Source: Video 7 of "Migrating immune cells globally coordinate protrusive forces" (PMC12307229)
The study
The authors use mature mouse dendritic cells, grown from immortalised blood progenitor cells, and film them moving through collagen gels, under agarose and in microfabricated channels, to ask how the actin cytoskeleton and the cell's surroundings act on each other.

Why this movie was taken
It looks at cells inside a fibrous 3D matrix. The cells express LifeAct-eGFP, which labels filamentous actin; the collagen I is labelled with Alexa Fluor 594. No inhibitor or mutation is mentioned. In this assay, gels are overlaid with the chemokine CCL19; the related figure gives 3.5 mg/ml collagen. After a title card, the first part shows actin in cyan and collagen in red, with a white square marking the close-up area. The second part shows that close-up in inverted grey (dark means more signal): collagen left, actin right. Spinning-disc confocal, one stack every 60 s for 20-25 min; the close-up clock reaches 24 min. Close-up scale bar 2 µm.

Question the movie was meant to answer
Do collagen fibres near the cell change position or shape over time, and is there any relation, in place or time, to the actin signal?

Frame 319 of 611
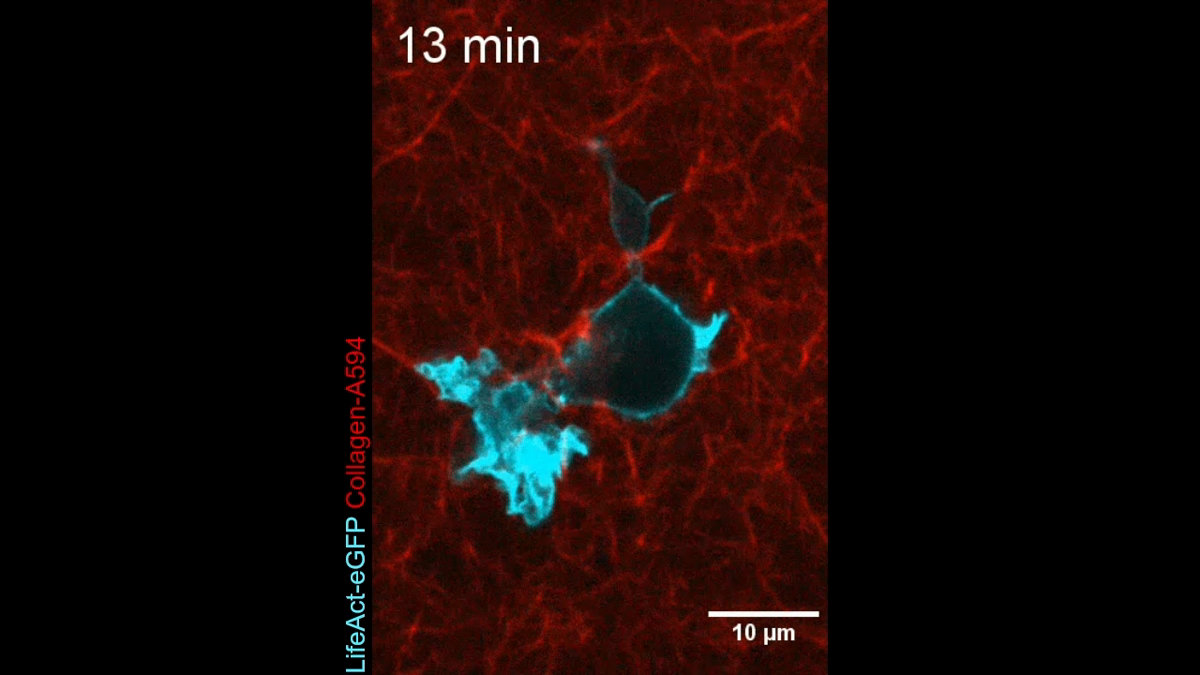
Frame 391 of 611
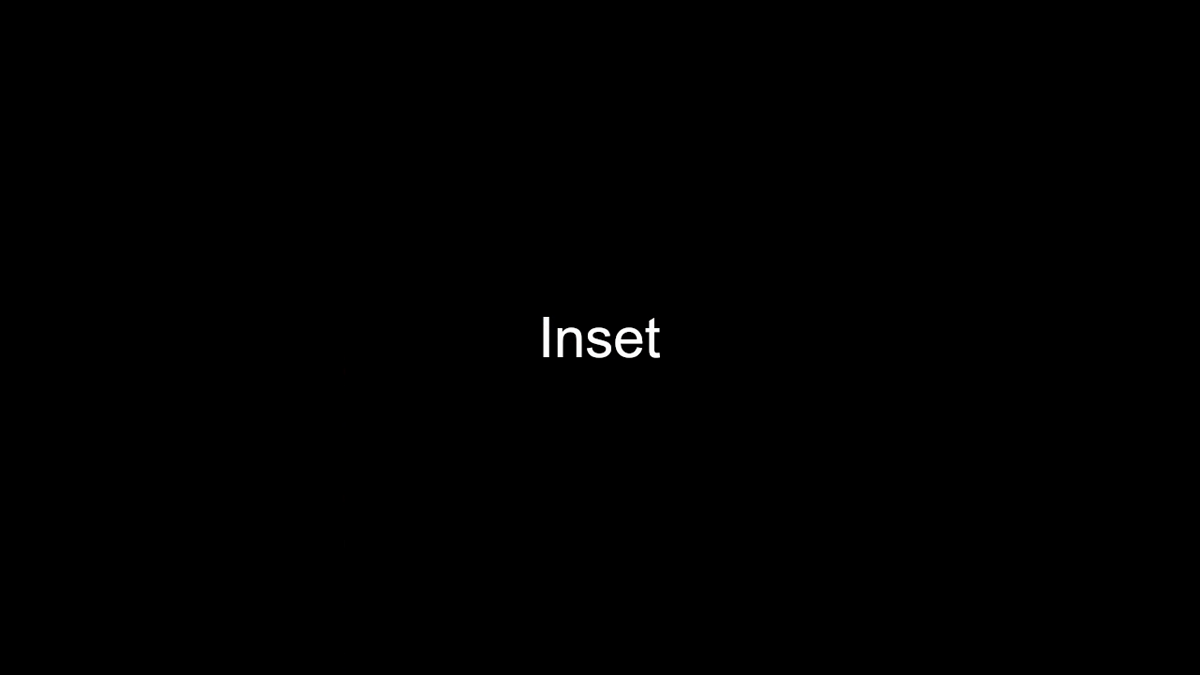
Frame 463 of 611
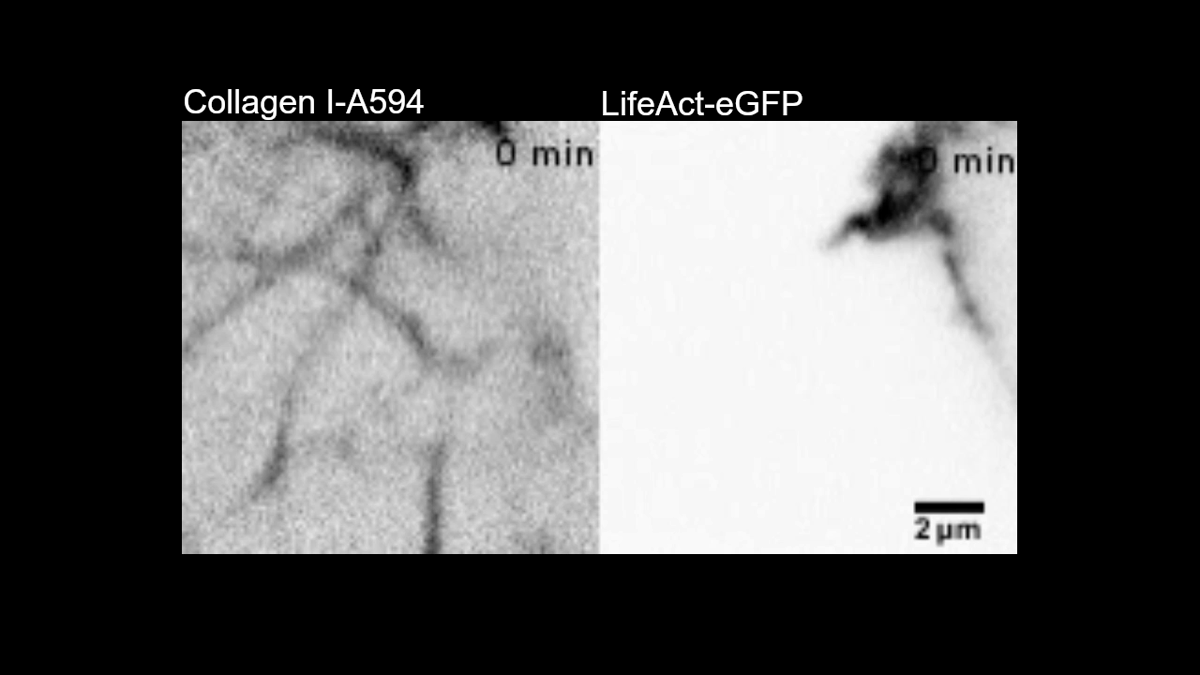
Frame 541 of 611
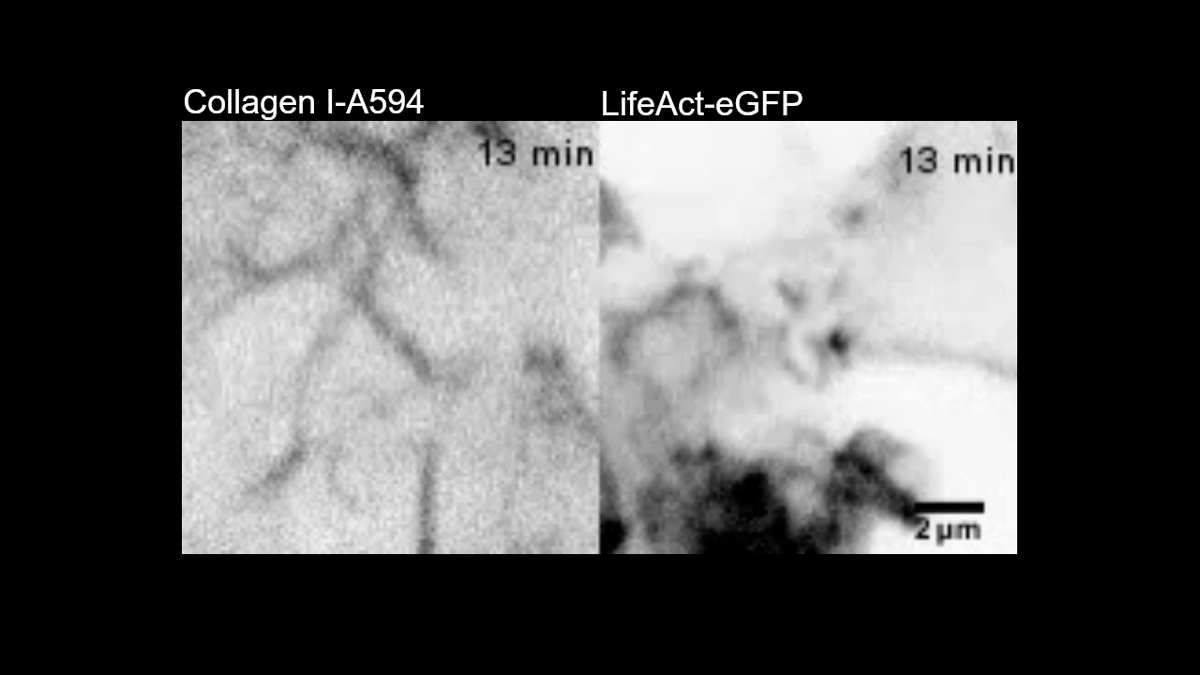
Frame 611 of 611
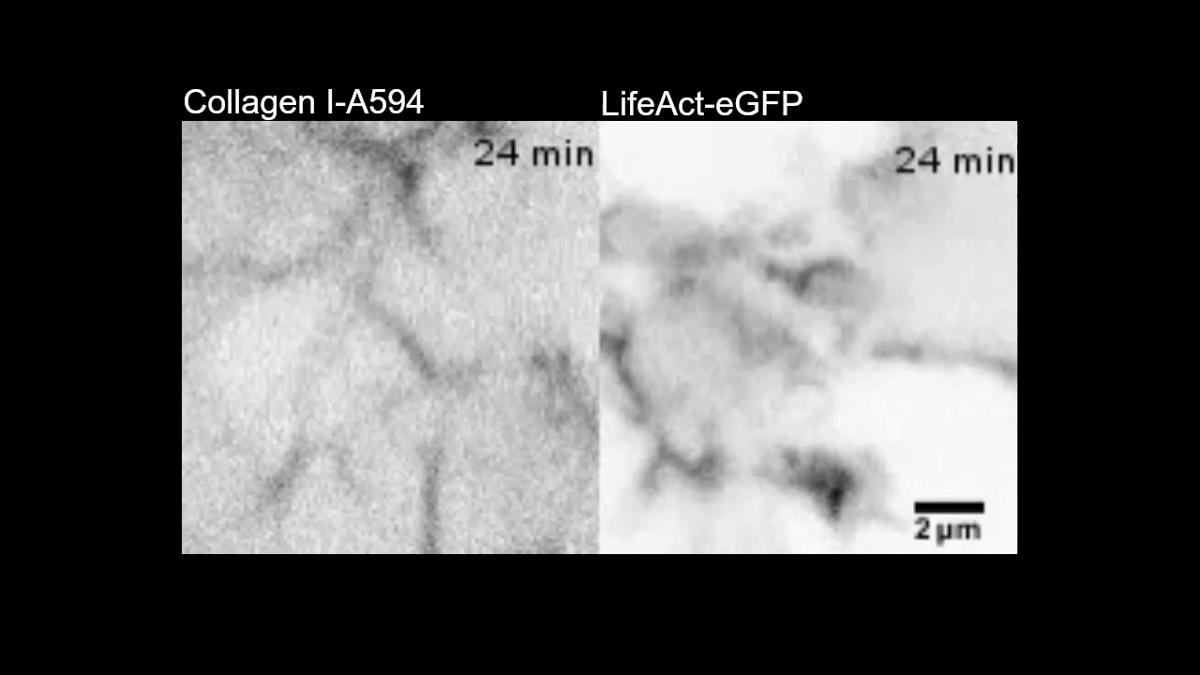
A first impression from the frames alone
A curved actin band forms between body and front, not at the leading edge, while the adjacent strand bows outward and then recoils. Seen: by 7 min a C-shaped LifeAct band, continuous with the straight cortex of the body, spans the passage between body and front. It persists at 10 min and is mere spots by 13 min. The central strand bows about 1 µm away from the body and recovers about half as the band goes. The site matters: a structure behind the front and ahead of the probable nucleus could widen a pore for the body rather than advance the edge. A central actin pool that dilates a path is, as I recall, a theme of work on these cells. Inference: this may be such a pore-widening structure. The strand had already begun to shift at about 2 min, so the band may only sustain or follow the bend.

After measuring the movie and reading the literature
Curved actin band beside a bending collagen strand
In the one dendritic cell filmed, a curved band of actin appears between body and front while the collagen strand beside it shifts by up to 1 µm and then comes partly back; the paper's own figure already marks this event, and the movie cannot show that the band causes it.

The causal tests come first, because they are what is missing. To say that the band opens the gap one would need a nuclear label, faster 3D imaging, more cells and loss of actin regulators in labelled collagen. None is in these files. The timing test that could be run came out against the band: once whole-panel actin is held constant, actin on the strand explains nothing more of the strand's position (partial r = 0.02), whereas whole-panel actin still does (0.56).

The observation itself holds, in one cell. A dendritic cell sends a ruffled front through a gap in dense collagen while its rounded body stays behind. At 6-7 min a smooth C of actin, continuous with the body cortex, lies 0.2-0.3 µm to the body side of a strand, several micrometres behind the leading ruffles. The strand moves outward from about 0.3 µm at 5 min to 0.88 at 7 (1.03 at most), returns to 0.43 by 13 min and 0.28 at 24. Far collagen drifts by only about 0.1 µm and the actin channel does not bleed into the collagen channel.

Three measurements narrow it. Most of the motion is the whole strand shifting; the bow proper is 0.33 µm and falls only to 0.24 by 13 min. Three of three other fibres move 0.38-0.51 µm under front actin without a C, two keeping about 90% of the shift. And on-strand actin peaks at 8 min, a minute after the displacement. In favour of a local effect, the central strand moves most, and its minute-to-minute changes follow on-strand actin (0.54) but not outer-side actin (0.14). The opposite rim barely moves, so the gap opens from one side. The body has not come through by 24 min.

The best reading is that this cell pushes fibres with actin-rich regions, the band probably contributing. That the band is the main pusher is about an even bet. The front, or a body bulging under pressure, could do it; in one Dock8-/- cell a bead rises under the nucleus without an actin pool.

It is not new. Extended Data Fig. 2c-e shows this cell, an arrow on this band, and difference images in which this strand and two other fibres are displaced. The text ties actin bursts to local deformation, and the abstract gives path dilation by central actin. Neutrophils in zebrafish epithelium (PMC12889812) and cancer cells in collagen (PMC9098560) show related behaviour. What remains is a time course of one strand.

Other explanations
1. The advancing front displaces the whole fibre network and the band only lines it. For: 3 of 3 other fibres move; whole-panel actin r = 0.81 and partial r = 0.56; most of the strand's motion is translation. Against: the central strand peaks at 7 min, while the vertical fibre peaks at 10, when actin reaches it; outer-side actin follows the changes poorly (0.14). About 0.3 as main cause.
2. The body bulges into the gap under pressure and the band is its cortex. For: continuity with the body cortex; a bead rises under the Dock8-/- nucleus without a pool; in Dock8-/- cells bead displacement still correlates with nucleus at about 0.5 and actin at about 0.6 (read from the plot). Against: on-strand LifeAct more than doubles from 5 to 7 min. Body volume was not measured (segmentation failed). About 0.2.
3. Drift, bleed-through or refocus. Drift and bleed-through are excluded by measurement; the depth relation within 1.5 µm z-steps is not. Below 0.05.
4. Adhesive pulling from the outer side. The paper finds talin is not needed for the central pool; not tested on this fibre.

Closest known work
Nearest: PMC12307229 (source; passages read, figures viewed): same cell, band, strand and idea. Left over: only the time course, the split of bow and translation, and the partial-correlation result for this one strand.
PMC12889812 (passages opened): zebrafish neutrophils, central Cdc42/WASP actin in front of the cell body pushes epithelial cells apart; cells, not fibres.
PMC4796365 (passages opened): dendritic cells; perinuclear Arp2/3 actin deforms the nucleus in constrictions; cells with actin in front of the nucleus tended not to pass; no fibre displacement.
PMC9098560 (passages opened): bladder cancer cells in collagen; dense actin correlates with the largest fibre displacement; 10 min intervals.
PMC8719638 (title and abstract only): WASP at substrate-induced membrane indentations in neutrophils.
The source's reference 22, cited for WASp in the central pool, did not come up in the searches.

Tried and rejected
Drift, repeats and bleed-through as causes. Band-specific timing: tested by partial correlation and failed. The bend being confined to the central strand: rejected, 3 of 3 other fibres move. The full 0.9 µm being a bow: rejected, the bow is 0.33 µm. Symmetric opening: rejected. The reading that the strand simply began its main shift at 2 min: not supported, since it was nearly back at 3 min, but a partial shift at 4-5 min does precede the clear C. Body segmentation merged front and body and was not used. One script stopped before the bleed test and was rerun. Darkness traces under the beads mix planes and were used only qualitatively.

